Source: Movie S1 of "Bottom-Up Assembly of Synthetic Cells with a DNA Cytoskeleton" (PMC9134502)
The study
The authors build artificial cytoskeletons from DNA and enclose them in giant unilamellar lipid vesicles (GUVs), used as cell-free models of a cell. Short DNA strands form tiles, and the tiles are designed to join by sticky ends into hollow nanotubes (filaments). The study tests what such filaments do in confinement and how they can be controlled.

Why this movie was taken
It belongs to the basic description of the simplest design, the single-tile (st) filament, with no azobenzene light switch, crowding agent or cholesterol membrane linker described for it. Imaging is confocal in Airyscan mode at room temperature. The DNA carries the dye Cy3 (orange in the paper's figures); the GUV membrane is DOPC/DOPG lipid with 1% Atto488-DOPE (green in the figures). Whether both channels and these colours are used in the movie is not stated. The file opens with a title card. Frame interval, duration and scale are not given.

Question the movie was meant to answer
Where is the DNA signal within a GUV, what form does it take, and does its arrangement change over time?

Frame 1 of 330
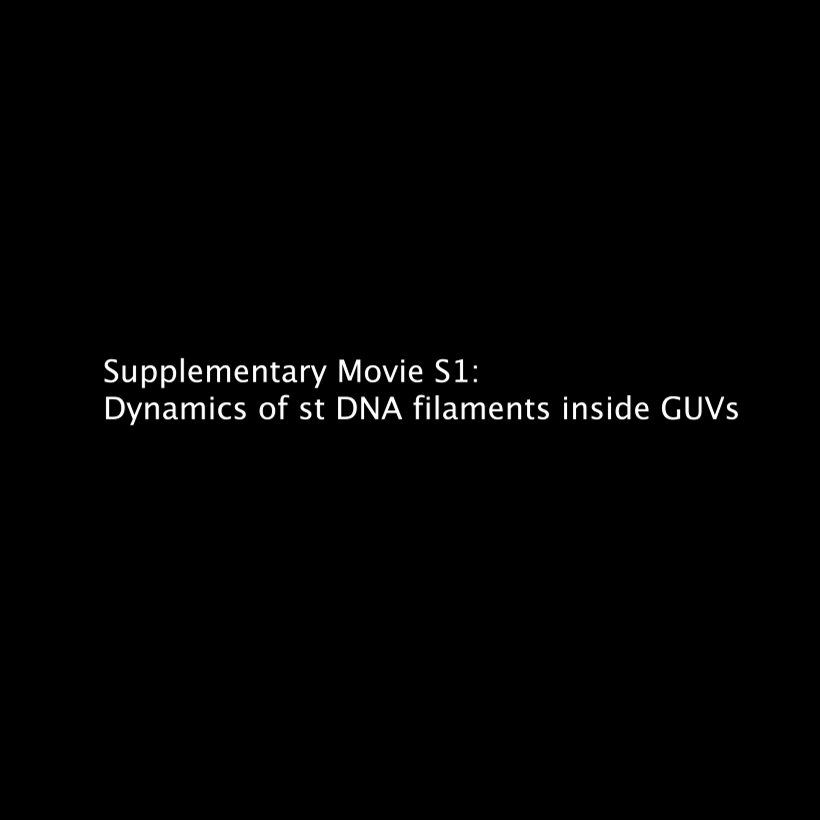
The system is a cell-free mimic of a cytoskeleton: short DNA strands fold into tiles, and the tiles join by sticky ends into hollow nanotubes enclosed in a giant lipid vesicle. The Cy3 on the DNA reports where the tiles are, whether or not they have polymerised, while Atto488-DOPE would mark the bilayer if that channel is shown. Unlike actin or microtubules, these filaments burn no nucleotide and have no motors, so any movement should come from thermal bending and diffusion, vesicle drift or flow, or tiles joining and leaving. In other work, DNA nanotubes of this kind are only nanometres wide but have a persistence length of about 20 µm (PMC5645730), comparable to the scale of a GUV, so the membrane could limit how they orient and bend.

With no crowder or cholesterol linker described, nothing is designed to bundle the filaments or tether them to the wall. DNA and DOPG are both negatively charged and should repel. Divalent cations can bridge DNA to gel-phase zwitterionic membranes, but did not attach it to fluid ones (PMC8154537), and DOPC/DOPG is fluid at room temperature. I would therefore guess at separate filaments moving through the lumen; a fixed shell at the membrane or a static clump would argue against that.

The state of the filaments is still unknown: this frame is only the title card, which names st filaments inside GUVs and promises dynamics.

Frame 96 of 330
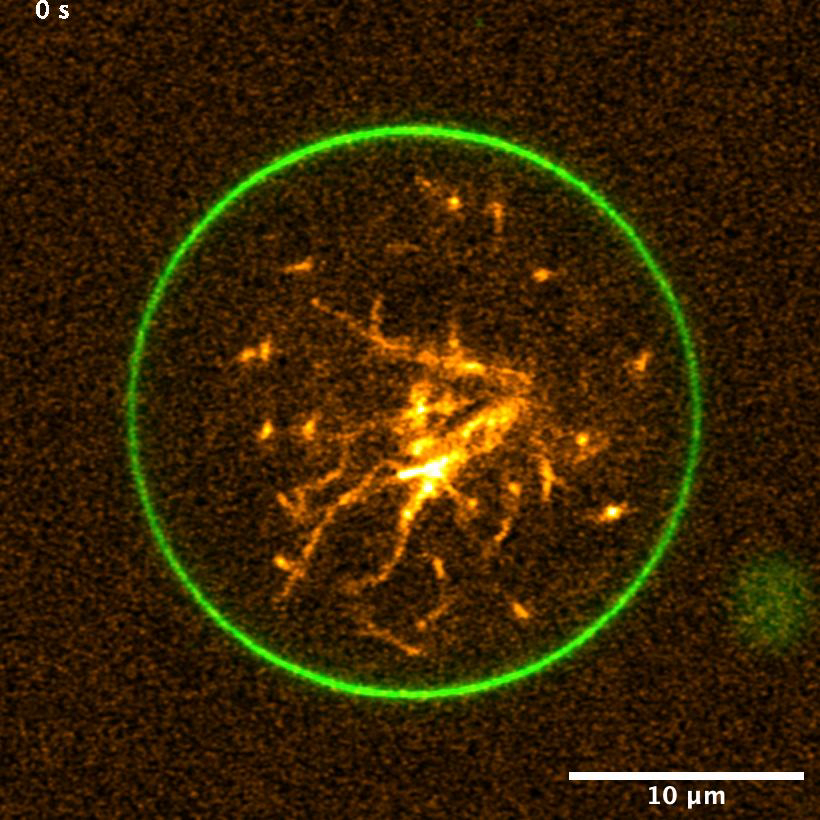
The tiles have already polymerised by the movie's zero time, and the filaments occupy the lumen of a GUV about 24 µm across. Cy3 picks out thin, gently curved filaments, the longest arms running several micrometres, as expected for semiflexible nanotubes. Many converge on a bright, off-centre core. This partly corrects my guess of separate filaments: some are entangled, stuck together or overlapping within the optical section, and divalent cations could be helping them associate without a crowder. The short rods and spots around the core may be short nanotubes, or longer ones crossing the focal plane.

The filaments form no shell along the Atto488-DOPE membrane, and most lie away from it, which fits the absence of a linker and the like charges of DNA and DOPG. The membrane stays round, so the filaments are not visibly deforming it. One time point cannot say whether the core is a lasting clump or a passing tangle.

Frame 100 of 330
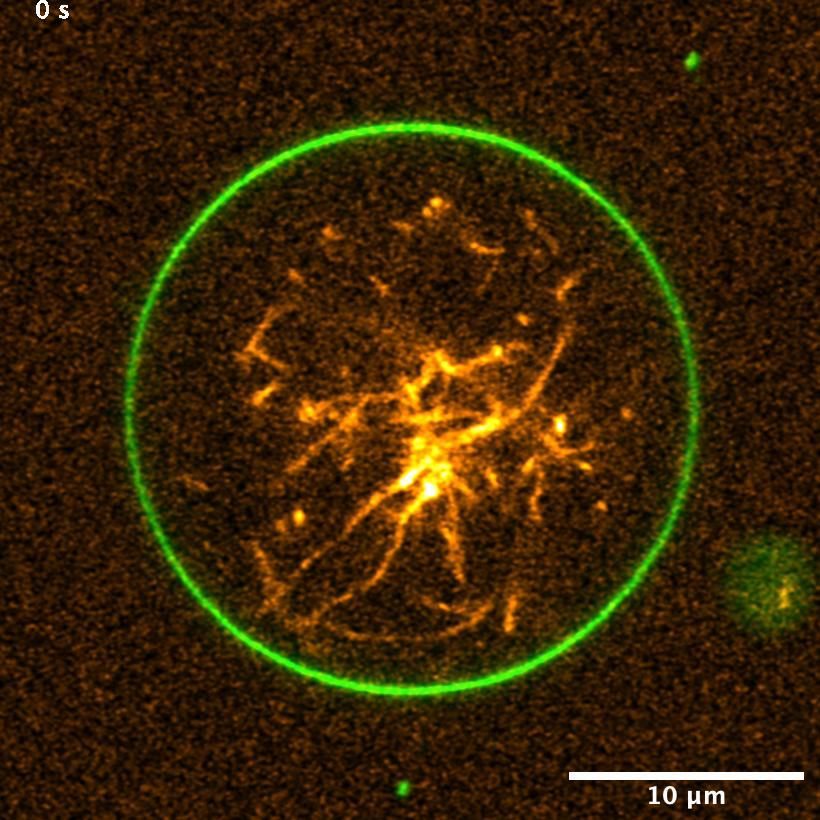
The filaments are bending, turning and diffusing on a fast timescale, while the dense core holds together. The clock still reads 0 s, so less than about a second has probably passed if it shows whole seconds. In that time the arms below the core swing and change curvature while still converging on it, and a long arm comes into view on its far side. The short rods around it are rearranged so much that most cannot be followed individually. This is too fast to be tile-by-tile growth; thermal motion carrying nanotubes through the thin optical section is the likelier cause.

The core shifts by less than a micrometre, so it looks more like a joined or entangled hub than a chance overlap, though the interval is short. A gently bowed filament now lies near the lower wall, roughly following its curve but about 2 µm inside it, so confinement may be guiding it without binding. The membrane stays round. Cy3 signal also appears within the neighbouring small vesicle, which probably holds filaments too.

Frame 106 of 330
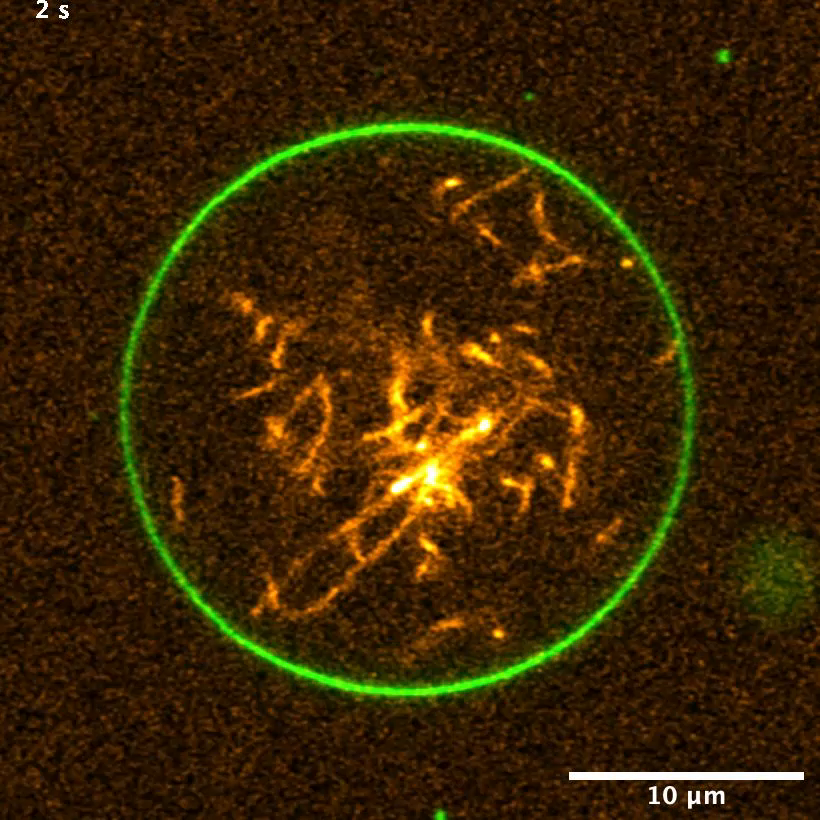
The filaments keep reshuffling thermally while their hub persists for about 2 s, which strengthens the case that nanotubes there are stuck together or entangled. The hub stays almost in place and keeps its thick, bar-like bundle. The two long arms on the opposite side remain rooted in it. One first bends into an arc roughly 10 µm long whose outer part crosses the other arm, so the pair outlines a loop for about a second; both then straighten and lie nearly parallel. Overlap or brief contact between two flexible arms explains this without a true ring. A large network should diffuse slowly, whereas a free rod 1–2 µm long in water would be expected to reorient within about a second. The short filaments fit this: most change position and angle, and the long arm on the far side swings, then can no longer be followed.

The bowed filament near the lower wall is reduced to short fragments, probably because it tilted out of the section, so it was not held there. A few others now come close to the membrane, with one apparently touching it, but no shell forms. The Cy3 spot in the small neighbouring vesicle moves and then disappears, most likely also by leaving focus. Nothing here requires tile gain or loss.

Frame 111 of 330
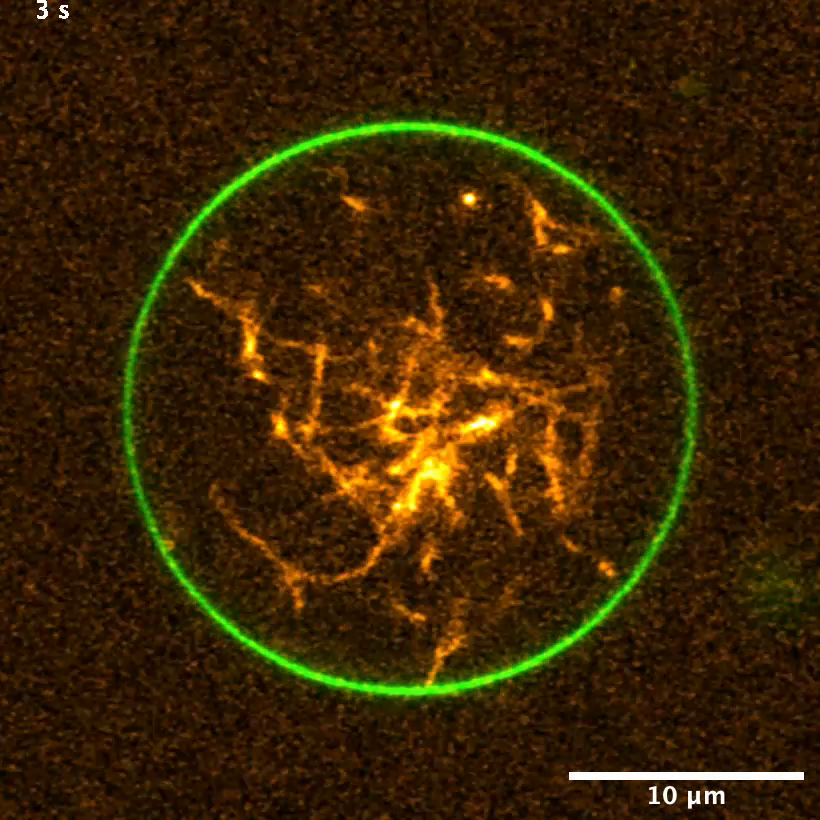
The network stays anchored around its hub while its parts flex, and the hub now looks like a jointed, deformable entanglement. The bar-like bundle I described at 2 s does not hold: its upper end remains a distinct bright rod, while the rest turns more upright and loosens into several branches. It was probably several filaments or small bundles lined up briefly.

One long arm bends from nearly straight into a smooth arc about 10 µm long, fades from view, then reappears with a similar curve. That return within about a second argues for passage through the focal plane rather than disassembly and regrowth. Such bending fits thermal motion of a nanotube with a persistence length of micrometres.

Filaments beside the hub now form a nearly continuous chain toward the upper-left wall, though overlap could mimic real joining. Another filament reaches the lower membrane end-on, without visibly denting it or starting a shell.

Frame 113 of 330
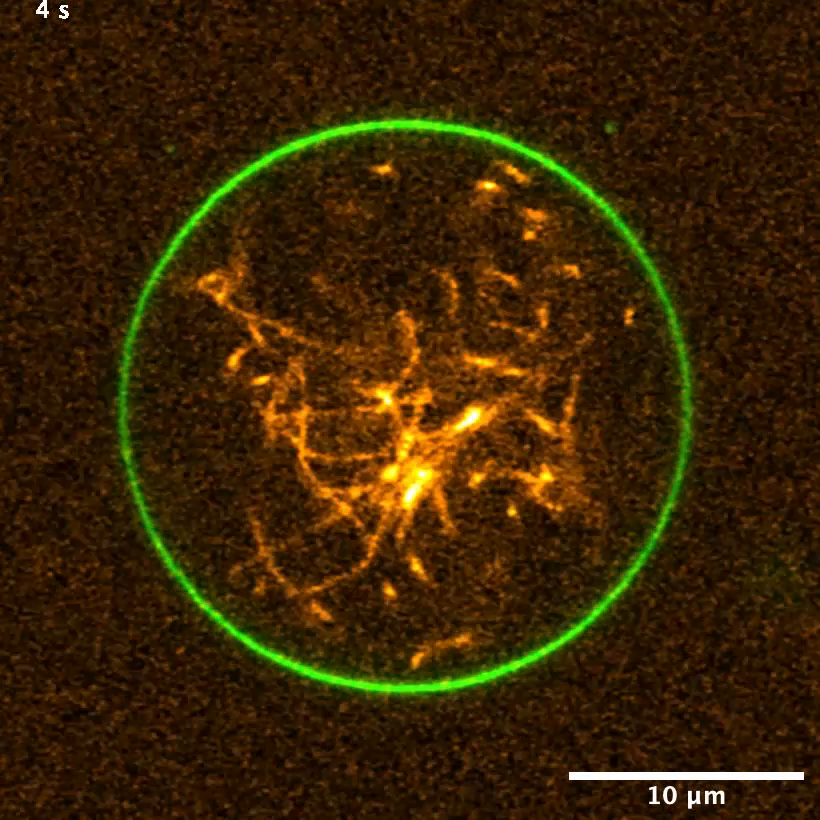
The hub keeps reconfiguring without coming apart, which supports a network of lasting contacts with flexible segments between them. Its two brightest rods briefly line up into one thick, bent bar, then separate again into two bright segments joined by fainter, roughly parallel strands. Thermal rotation of small bundles about shared junctions, partly in and out of the section, could do this in under a second; tile exchange need not be involved. The long arc stays rooted in the hub while its outer part changes from a smooth curve to a sharper bend.

The chain toward the upper-left wall breaks into separate pieces and is replaced by a different line of filaments, so I should not read it as real joining; overlap was probably mimicking it. Beside the hub, crossing filaments now look like a small mesh, with the same caveat.

The filament that met the lower membrane end-on has turned and moved about 1 µm inward, so that contact was transient rather than tethering. The membrane remains round.

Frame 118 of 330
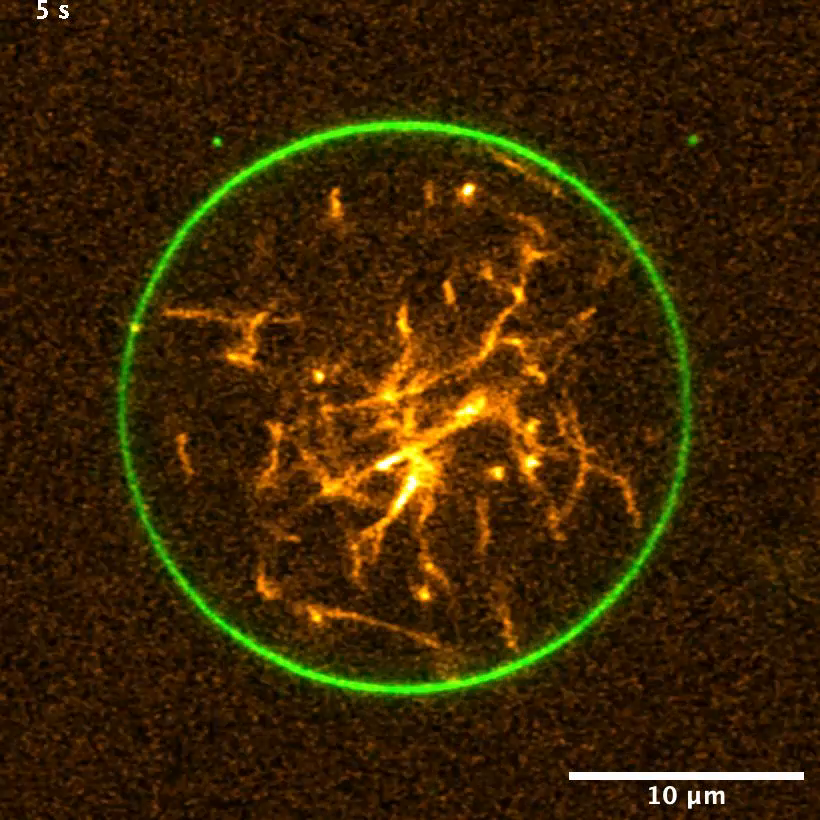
The network keeps flexing about lasting contacts, and it seems to have a second junction about 3 µm above the hub's brightest point. There, one arm flicks between hooked and nearly straight while its base stays put, and a branched line roughly 10 µm long comes into view from the same point toward the upper-right wall. Some rods I treated as free and short may therefore have been pieces of longer filaments crossing the focal plane.

Within the hub, the two bright bundles separate, reconnect and end up crossing, with one extending straight through. Thermal pivoting and sliding would explain this; the bundles need not grow. The long lower arc straightens and is then lost, leaving a shorter, forked arm in focus.

New filaments lie near the lower and upper-right walls, running roughly along the membrane but inside it. Confinement could align them without binding. A small Cy3-like spot appears on the left membrane, but no shell forms and the vesicle stays round.

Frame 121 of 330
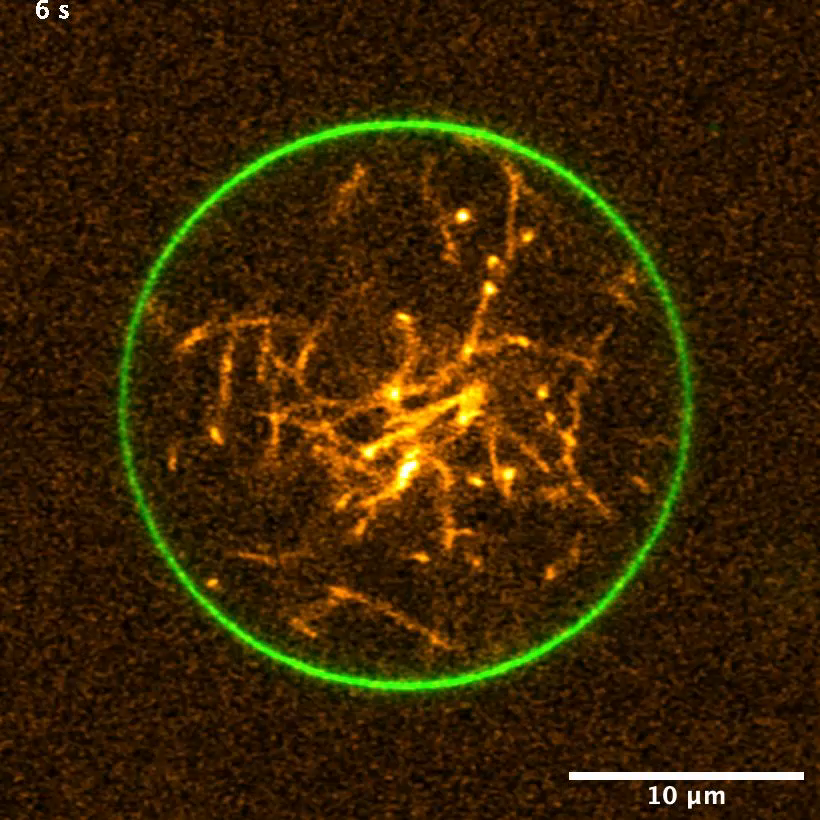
The second junction above the hub now looks real: through about a second of thermal motion it stays put, with its flexible arm and the branched line still rooted there. The line straightens and reaches about 11 µm toward the upper-right wall, although its far part could be several overlapping filaments.

The hub's crossing was not a fixed joint. The bundles draw into a compact knot, the lower one stretches out, and the upper one then reappears as roughly parallel strands beside it. Loosely associated nanotubes rotating and sliding through the section would explain this without tile exchange.

Near the lower wall, a filament about 7 µm long stays in view and flexes from a shallow bow into an arch, keeping a small gap from the membrane, which fits confinement without tethering. The Cy3 spot on the left membrane disappears, although a weak signal is back near the same place at the end. A streak along the upper-right membrane appears and then dims to about half without vanishing, so these contacts are changeable rather than fixed.

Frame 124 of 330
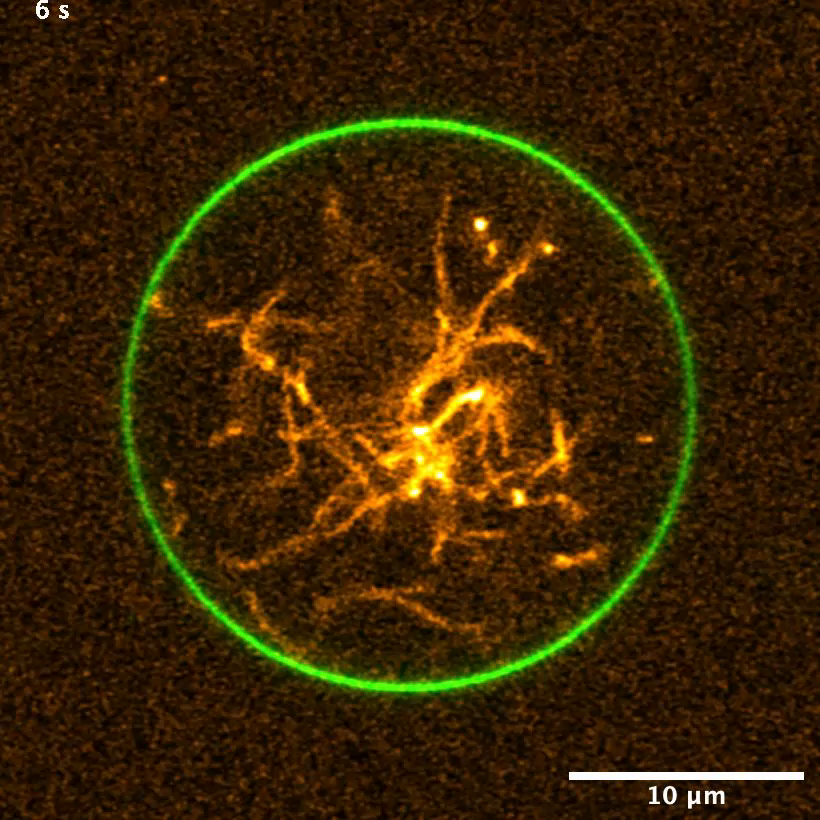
The second junction now looks less like a fixed point and more like a stretch where filaments run side by side, so "stays put" was too strong. The clock still reads 6 s. Within that second, its hooked arm straightens and appears about 9 µm long, then meets the branched line roughly 2–3 µm above its old base, leaving the two arms splayed like a V above a shared, brighter stem. Tile addition could not plausibly lengthen an arm that fast, so much of it was probably out of focus. Lateral sticking or simple overlap could make the stem.

In the hub, the upper parallel strands gather into one bent bundle joined to a compact, many-armed knot. Pieces toward the lower-left wall now form a continuous filament about 8 µm long reaching the hub, again suggesting that some "short rods" are parts of long ones.

The filament near the lower wall relaxes from an arch to a shallow S, still clear of the membrane. The streak on the upper-right membrane brightens again before it is lost, having lasted about a second, and a Cy3 spot returns to the left membrane within about 1 µm of the earlier one. Filaments may therefore revisit or linger at the wall, but no shell forms.

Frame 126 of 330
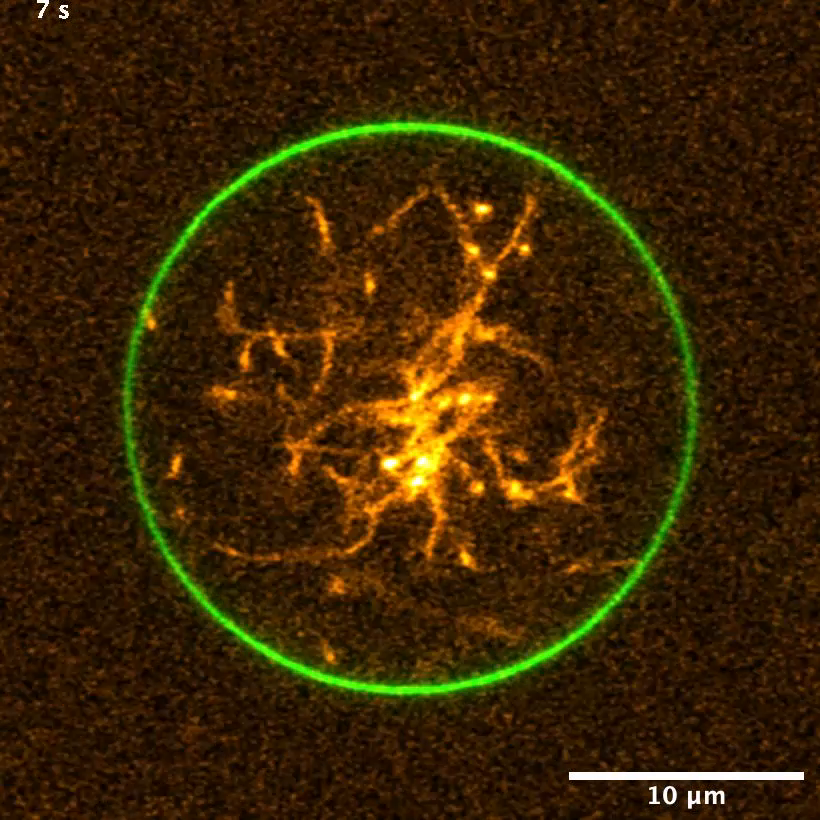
The network is flexing and rearranging around connections that mostly survive, and the stretch of side-by-side filaments above the hub holds for another second or less. Its V first loses most of one arm. Both arms then reappear, with the fork about 3 µm farther from the hub and a longer shared stem. Filaments zipping together laterally could do this, but so could overlap or a different filament entering the section, because the arm was not followed continuously.

The lower-left filament remains joined to the hub while bending from nearly straight into a pronounced curve, which supports a real flexible connection. To the left of the hub, two strands keep meeting at a node that moves less than about 1 µm, perhaps a third junction. The hub's bent bundle splays into several strands, so it was another temporary alignment.

The filament near the lower wall tilts, then fades to blur, most simply by leaving focus. The Cy3 spot on the left membrane stays within about 1 µm, so this contact lasts longer than a single encounter, but no shell forms.

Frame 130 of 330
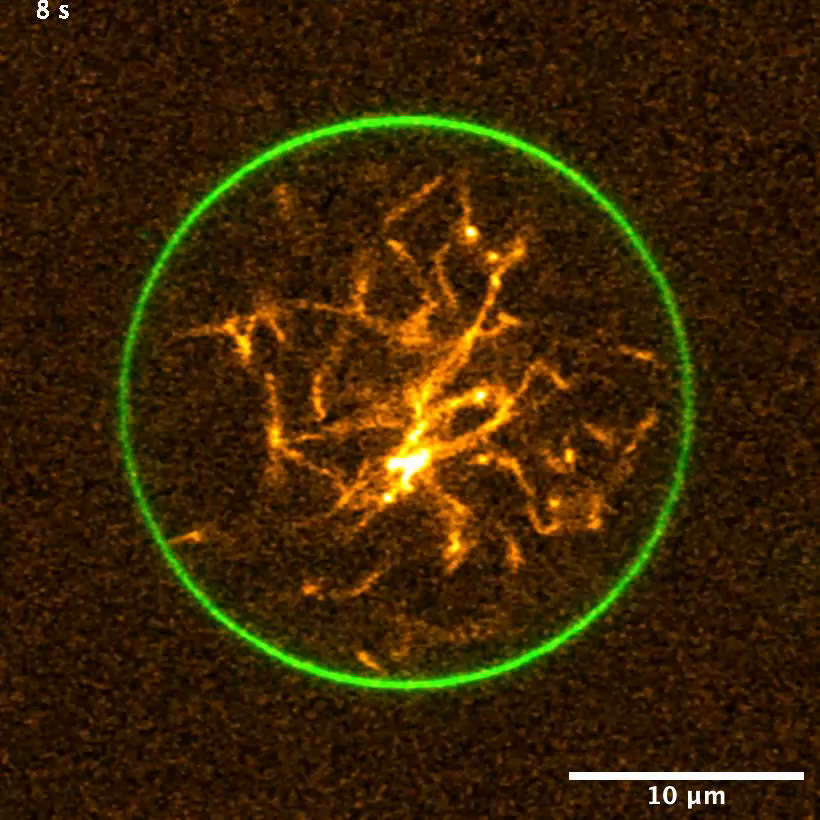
The network is still rearranging around surviving contacts, and the node left of the hub now looks like a genuine third junction. Its strands swing and change length, but the node can be picked out throughout and moves only about 1 µm, partly with the slight drift of the whole vesicle. The shared stem above the hub also persists, though its forks do not: it frays into several arms, then appears mainly as one long filament with a short side branch. That weakens the progressive zipping I suggested last time; reversible side-by-side contact or overlap within the section fits better.

In the hub, separate bright bundles draw into a compact knot, while strands on its right side part to reveal a loop about 4 µm long, perhaps only a crossing. The long lower-left filament is lost, most simply out of focus. The Cy3 spot on the left membrane also goes, after holding its place for about a second, as weak or chance contact would. Another filament lingers near the lower-left membrane and ends with its tip apparently touching it, but no shell forms.

